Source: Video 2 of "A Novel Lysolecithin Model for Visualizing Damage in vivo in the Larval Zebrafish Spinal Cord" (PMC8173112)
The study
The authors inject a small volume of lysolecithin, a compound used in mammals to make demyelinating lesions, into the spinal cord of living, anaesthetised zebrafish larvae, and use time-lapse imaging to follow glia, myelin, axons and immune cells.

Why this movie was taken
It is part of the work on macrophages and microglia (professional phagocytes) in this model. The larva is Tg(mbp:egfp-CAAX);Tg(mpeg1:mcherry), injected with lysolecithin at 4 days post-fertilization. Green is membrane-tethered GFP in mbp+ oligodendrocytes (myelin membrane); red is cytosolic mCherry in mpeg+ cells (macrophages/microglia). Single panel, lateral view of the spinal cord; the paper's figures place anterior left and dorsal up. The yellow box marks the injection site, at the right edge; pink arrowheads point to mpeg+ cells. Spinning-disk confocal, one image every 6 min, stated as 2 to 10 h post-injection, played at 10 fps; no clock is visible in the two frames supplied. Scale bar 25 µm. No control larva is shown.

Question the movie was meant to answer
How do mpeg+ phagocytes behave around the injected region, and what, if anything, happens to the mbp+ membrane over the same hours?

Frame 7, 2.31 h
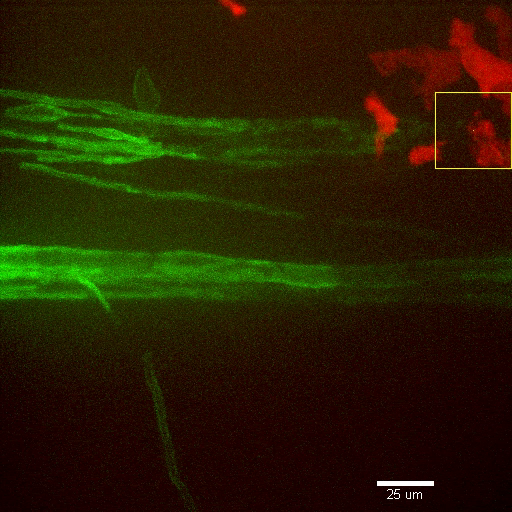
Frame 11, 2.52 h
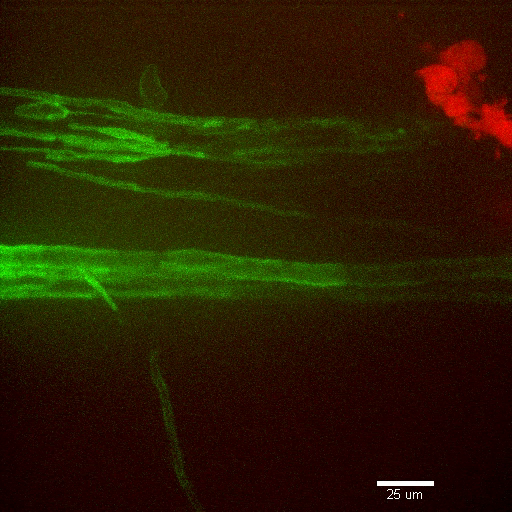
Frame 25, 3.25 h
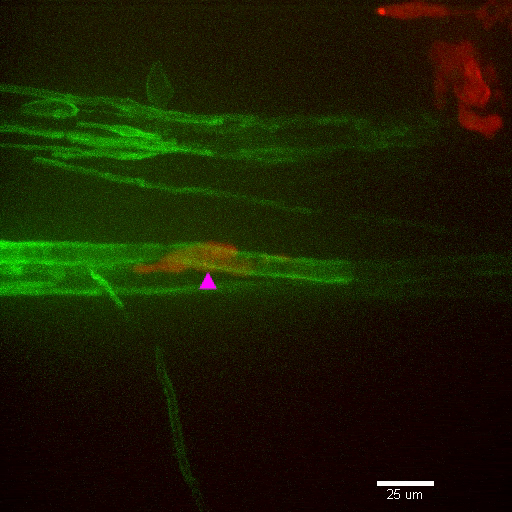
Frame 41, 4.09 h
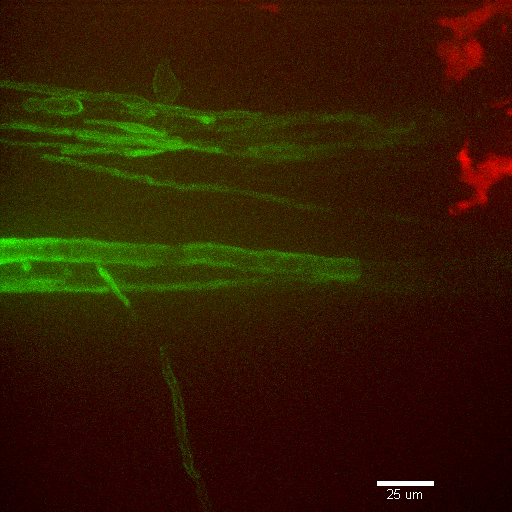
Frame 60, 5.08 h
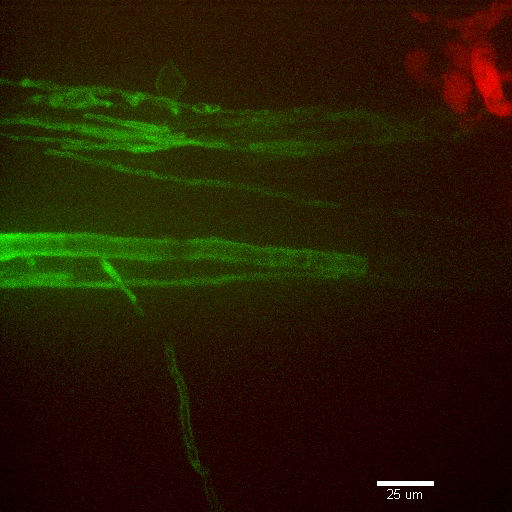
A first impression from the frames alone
Distant myelin breakdown starts far from the lesion and extends toward it. Seen: the first hollow (by about 2.3 h) forms well over 100 µm from the injection. A second hollow and a bright swelling follow by 4.09 h, beading by 4.6 h, and small rings on the lesion-ward part of the strand by 6.6 h. Membrane next to the injection was already faint and beaded at 2.00 h, so a stretch that still looked continuous lay between two damaged zones. Inference: simple diffusion of lysolecithin along the tract should reach the lesion-ward stretch first. A signal carried by an injured axon, failure of one oligodendrocyte, or a second pocket of injected fluid fits the order better. Small rings farther out at about 9 h complicate a one-way spread and may be a focus effect.

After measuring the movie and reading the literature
Myelin ovoids real; spread toward lesion unsupported
In one zebrafish larva, myelin ahead of a lysolecithin injection turns into hollow beads, as the authors report, but the distant hollow was already there when filming began and one bright bulb moved away from the injection, so a spread of damage toward the injection is not shown.

What cannot be tested comes first. This larva has no tracer image, axon label, single-cell label or depth series, so neither an axonal signal nor direct toxin exposure can be shown here. Only the order of visible events can be checked, in one strand of one animal.

The first reader described a hollow far from the injection, then damage reaching toward it. The structures are real. The time base is not: 34 of 154 frames are exact repeats, and labels in Fig. 5A place the movie at about 2.4-14.3 hpi (inference).

The hollow cannot be called first. It already has two walls and a darker lumen at frame 1, while the neighbouring sheaths stay equally sharp. It began before filming.

Nor was the stretch nearer the injection quiet. A bright bulb there moved about 27 um away from the lesion over frames 1-56, the same in 9 of 9 tracker settings. It is most convincing from frame 35 on, when it is a distinct bulb moving about 19 um. I tested this against 26 unselected peaks in intact sheaths: 4 slipped at least 15 um the same way, the largest 23.6 um. The bulb exceeds all 26, but this is one object and the margin is small. A second segment fell within the noise and is not counted. Beading then appeared along about 90 um within roughly an hour, by eye. Rings nearest the injection came late, at frames 88-91, which fits the original reading; other rings formed at the opposite end, which does not. Automatic onset measures showed no clear gradient but were weak in dim regions.

The simplest account is patchy vacuolation in a tract within reach of the fluid. The paper reports dispersal of 1-2 somites each way and imaged one somite anterior on purpose. Distance alone therefore needs no travelling signal. Axons looked unchanged at 8 hpi in other larvae (Fig. 4). One failing oligodendrocyte remains possible, and spread toward the lesion is not excluded.

The ovoids are already published from this movie (Fig. 5A) and apparently this larva (Fig. 3D). Related swelling after LPC is in PMC7618902, and spreading LPC demyelination in PMC7324938. The one other usable movie shows no ovoids. What is left is one bulb moving away from a lesion: a lead for a labelled, volumetric repeat and no more.

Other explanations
1. True spread toward the lesion, for example from injured axons. For: rings nearest the lesion are the last named event (frames 88-91), and some texture changes there are late. Against: the hollow has no recorded onset, a bulb moves the other way, rings also form anteriorly. Fig. 4 reports axons indistinguishable from control at 8 hpi in other larvae, which speaks against gross axon loss but not against a subtler signal. About 12%.

2. One oligodendrocyte failing. For: near-synchronous beading along one strand beside intact sheaths; Fig. 3G shows an ovoid in a single labelled cell. Against: cells not separable here; the hollow is 24 um long. About 15% as the whole explanation; it may also be part of the best account.

3. Focus or drift. For: drift up to about 39 px laterally, late loss of ventral focus; faint rings could enter focus at frames 88-91. Against: adjacent fan unchanged at those frames, stable early sharpness. About 8% for the overall pattern.

4. Phagocyte passage triggers the late rings. For: 1 mpeg+ cell passes beneath the strand in projection at frame 86, rings at 88-89. Against: 1 similar passage at frame 76 with no new ring before frame 88. 1 of 2 events; about 10%, those rings only.

5. Second pocket of fluid: untestable here.

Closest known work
Nearest: PMC8173112 (source; opened, passages and Figs 1, 3-7). Same ovoids, apparently the same larva. Left as new: only the order along the strand, which does not hold as claimed, and one bulb moving away from the lesion.

PMC7618902 (opened, passages): dynamic myelin swelling in zebrafish models and LPC-treated mouse slices; swellings persist, grow, resolve or fragment. Differs: no spatial order around an injection in the passages read.

PMC7324938 (opened, passages): LPC demyelination in mouse cord spreads to about double its area. Differs: tissue scale, with axon loss.

PMC7292648 (opened, passages): sheath extension and retraction in new mouse oligodendrocytes over days.

PMC3676349 (abstract only): process retraction in culture without cell death.

PMC4295166 (opened): no relevant passage found.

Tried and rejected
Bead-index kymograph: no monotonic order, confounded by dim lesion-side signal. Window decorrelation: scattered onsets (frames 44, 51, 57, 93, 114, 118, 136, 137, 141); 1 of 6 nominal control windows also fell. Edge roughness: missed beading visible by eye, so its nulls are not evidence of absence. Sheath-end gradient detector: jumped between positions. My earlier control of four hand-picked points (1-2 um movement) was too kind; the unselected null of 26 peaks replaced it and weakened the retraction claim. Second and third moving fronts dropped.

